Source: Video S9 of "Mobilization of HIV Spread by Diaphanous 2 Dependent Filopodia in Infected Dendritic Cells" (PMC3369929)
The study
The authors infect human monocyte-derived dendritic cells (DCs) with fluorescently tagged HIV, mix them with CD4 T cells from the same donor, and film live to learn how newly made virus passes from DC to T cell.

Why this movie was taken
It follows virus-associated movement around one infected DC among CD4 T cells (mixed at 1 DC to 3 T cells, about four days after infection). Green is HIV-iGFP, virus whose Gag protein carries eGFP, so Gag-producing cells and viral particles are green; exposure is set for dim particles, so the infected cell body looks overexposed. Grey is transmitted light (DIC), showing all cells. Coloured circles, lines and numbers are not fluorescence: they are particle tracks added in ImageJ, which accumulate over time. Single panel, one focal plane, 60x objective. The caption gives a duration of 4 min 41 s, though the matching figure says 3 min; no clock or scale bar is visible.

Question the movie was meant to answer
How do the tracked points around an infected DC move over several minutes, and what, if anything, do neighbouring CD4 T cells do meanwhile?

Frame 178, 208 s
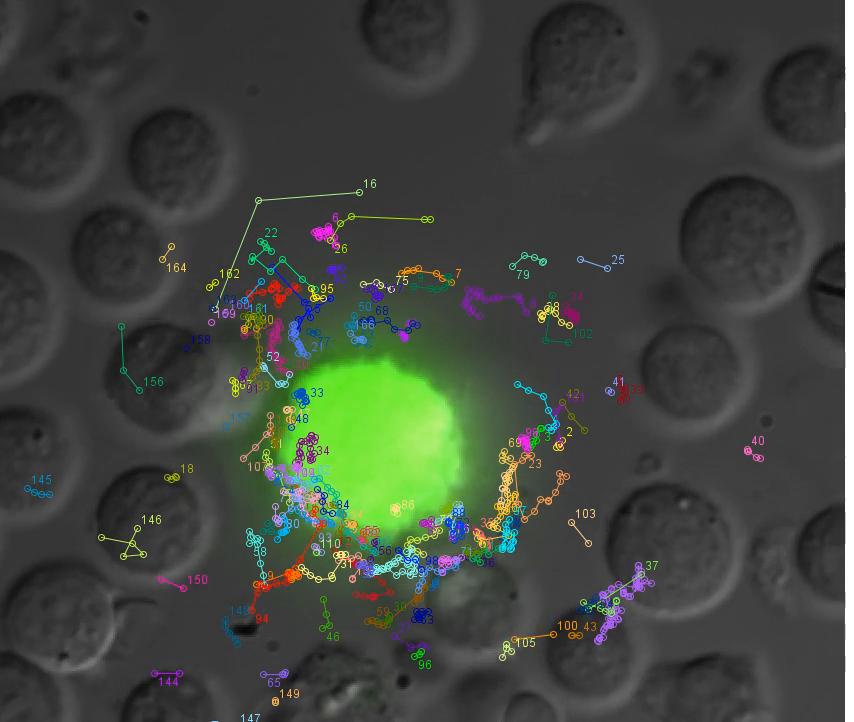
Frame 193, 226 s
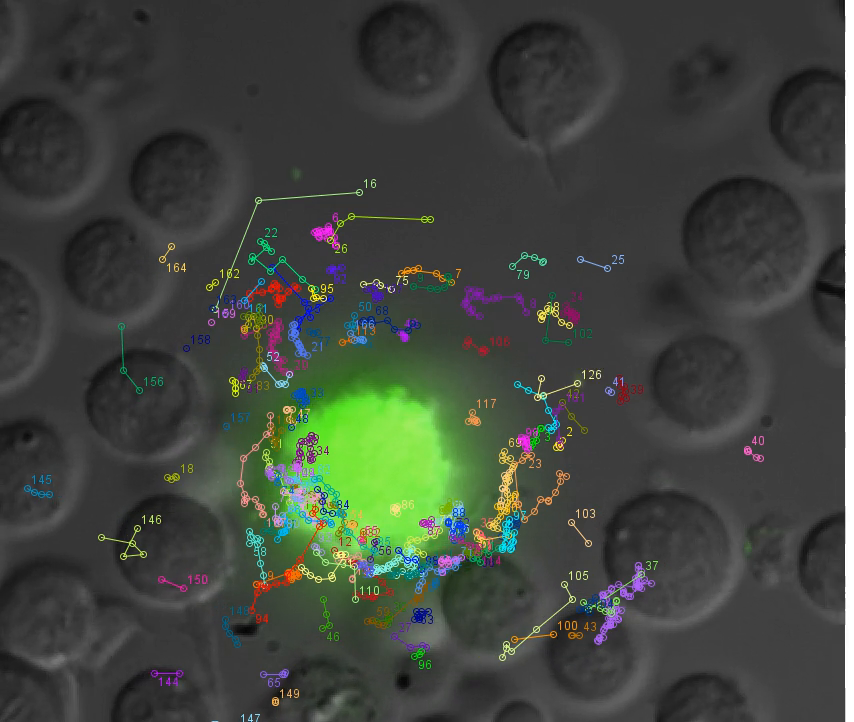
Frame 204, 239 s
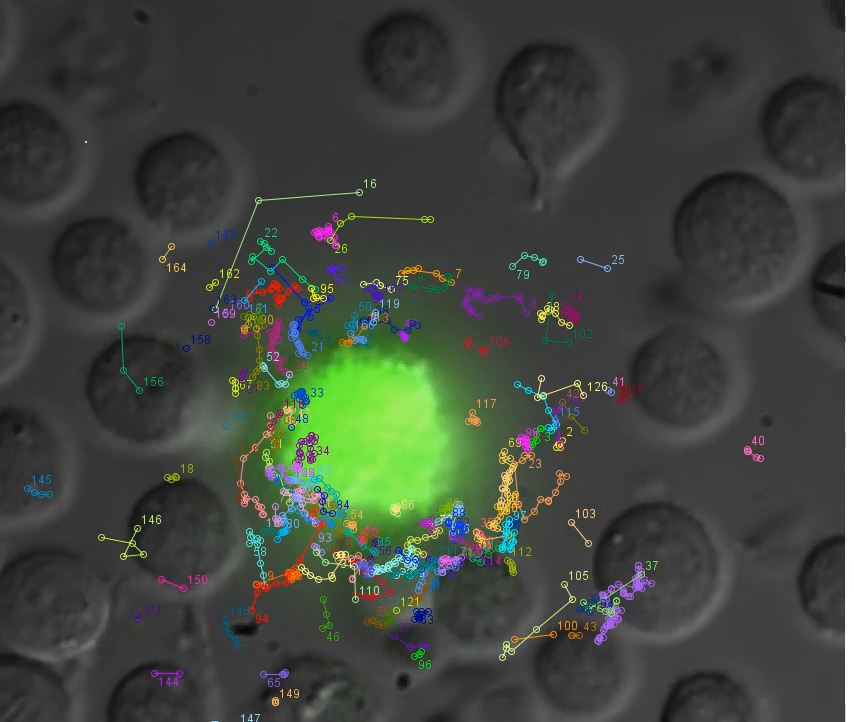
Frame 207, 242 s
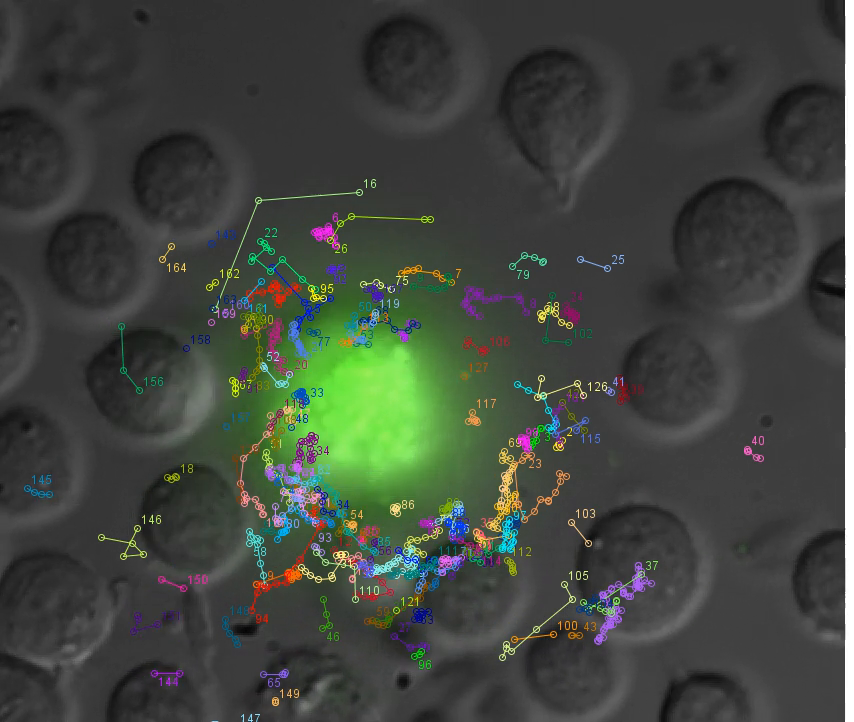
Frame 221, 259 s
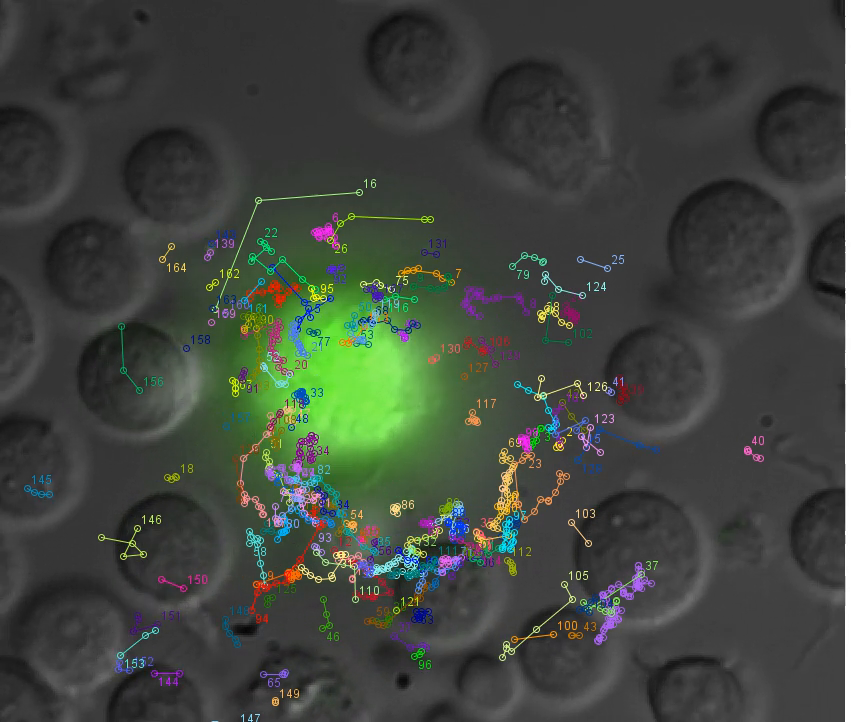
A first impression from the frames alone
The DC and its flanking T cells move as one small cluster without a visible synapse. The blurred upper-left T cell slides down the DC's left flank as the DC sinks (about 202-226 s). It climbs again as the DC rises (about 233-280 s). The blurred lower T cell leaves a sharp neighbour and follows the rising DC, while T cells farther off stay nearly in place. The shared timing and reversal suggest physical tethers, probably thin DC processes too faint for DIC, rather than chance drift. No T cell gains definite Gag and no resolved synapse forms in this plane, so the T cells may be held before or without stable synapse formation. Crowding or local flow in the medium could also carry them.

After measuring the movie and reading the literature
Infected dendritic cell moves with two T cells
In one recording, two of the three T cells that the authors call tethered move down and then up with one HIV-infected dendritic cell and swing round it roughly as its body turns; the paper already reports the tethering, and whether tethers, local flow or crowding cause the shared motion was not tested.

Tests that would settle the cause could not be run: there are no beads at the T cells' height, no membrane label in 3D, and no matched control co-culture. What follows is one dendritic cell (DC) in one recording.

The question was whether T cells blurred against an infected DC move with it, and whether that implies tethers without a synapse. Two of the three T cells that the authors mark as tethered do move with it in the second half. In Video S10, the same recording with fewer overlays, the DC drifts down about 53 px and then climbs 119 px. The upper-left and lower T cells reverse with it, travelling about one and a half times as far at roughly constant distance. The DC's surface also turns, about 27 degrees one way and 42 the other. The upper-left T cell swings 27 and 49 degrees; the lower one 3 and 61.

Much counts against a tight cluster. The third T cell stays behind. In the first half no pair of T cells swings together. The lower T cell misses the first turn. The match between turning and swing beats time-shifted versions only narrowly, about p = 0.07. One unmasked setting gave a late turn of only 10 degrees, and one control cell seemed to turn 110 degrees, so the turn measurement may drift. T-cell positions were read by eye.

Nor are neighbours still. Five of seven in-focus T cells shift down during the sinking, and four of seven correlate with the DC vertically, which suggests some local flow or crowding. In the rise, five of seven move the opposite way. Free specks show no net drift, a weak test.

Attachment is the best explanation, at about 65%, because the lower T cell follows the DC upward when most neighbours do not. But no process linking these cells is seen. The moving T cells are out of focus while every control is in focus, so height is confounded with tethering, in the paper's comparison too. An uninfected DC in S3 also drifts with its T cell. A single plane with an overexposed DC cannot show that a synapse is absent.

The source paper already reports the main point: Fig 3E-F and S10 mark these T cells as tethered and plot their displacement. In what I read it does not plot the DC's own motion. Five literature searches found no report of co-turning.

Verdict: largely a published observation, with a small, uncertain addition from one cell.

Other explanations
1. Local flow or swirl carrying loosely settled, out-of-focus cells, about 20% as the main cause. For: T1 and T2 are blurred while every authors' control is in focus, so height and tethering are confounded; 5 of 7 in-focus neighbours share the sinking; Methods say cells had settled above the coverslip. Against: 5 of 7 move opposite in the rise; free specks show no mean drift (rise -0.11, -0.08 px/frame, sem 0.12, 0.14), but that test had no positive control and does not cover the T cells' height.
2. Crowding or pushing, about 8%. For: U_left follows the DC (y-step r 0.59, and -36 px in the rise). Against: T1 follows from below.
3. Independent crawling round the DC, about 7%. For: T3 and the first half. Against: shared reversal.
4. Stage drift or tracking bias. Background marks are fixed and neighbours move in opposite directions, so drift is unlikely; focus does change, and rotation size is setting-dependent.
"No synapse" cannot be judged in one plane with an overexposed DC; "before or without a synapse" is untested.

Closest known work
PMC3369929 (source, opened) is nearest: same recording, same T cells, same tethering claim. Left as new: only that T1 and T2 are compared with the DC's own path and turning, in one DC.
PMC5825902 (review, opened by keyword): budding at DC filopodia tips could tether several CD4 T cells; motile infected T-cell syncytia tether uninfected T cells. No co-turning in the passages seen.
PMC4652184 (opened by keyword; no match for tether, live, rotat): HIV-induced, Diaph2-linked DC filopodia; no co-movement found.
PMC5382290 and PMC4928115 (search abstracts only, not opened): rotating border-cell clusters; tethers on rolling neutrophils. Other systems.

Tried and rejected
Template and ring trackers lost cells and were dropped; a check failed; a gradient-ring tracker held seven in-focus cells, with weak spots (minimum scores 2.3 for lowright, 2.8 for V_lowleft). A spike near f165 came from my start positions. One rotation run returned nothing. Rejected: rigid translation (slopes 1.4-1.6), a cluster rigid through the whole movie, and still neighbours throughout. The pale right-flank body was visible too intermittently to correlate.

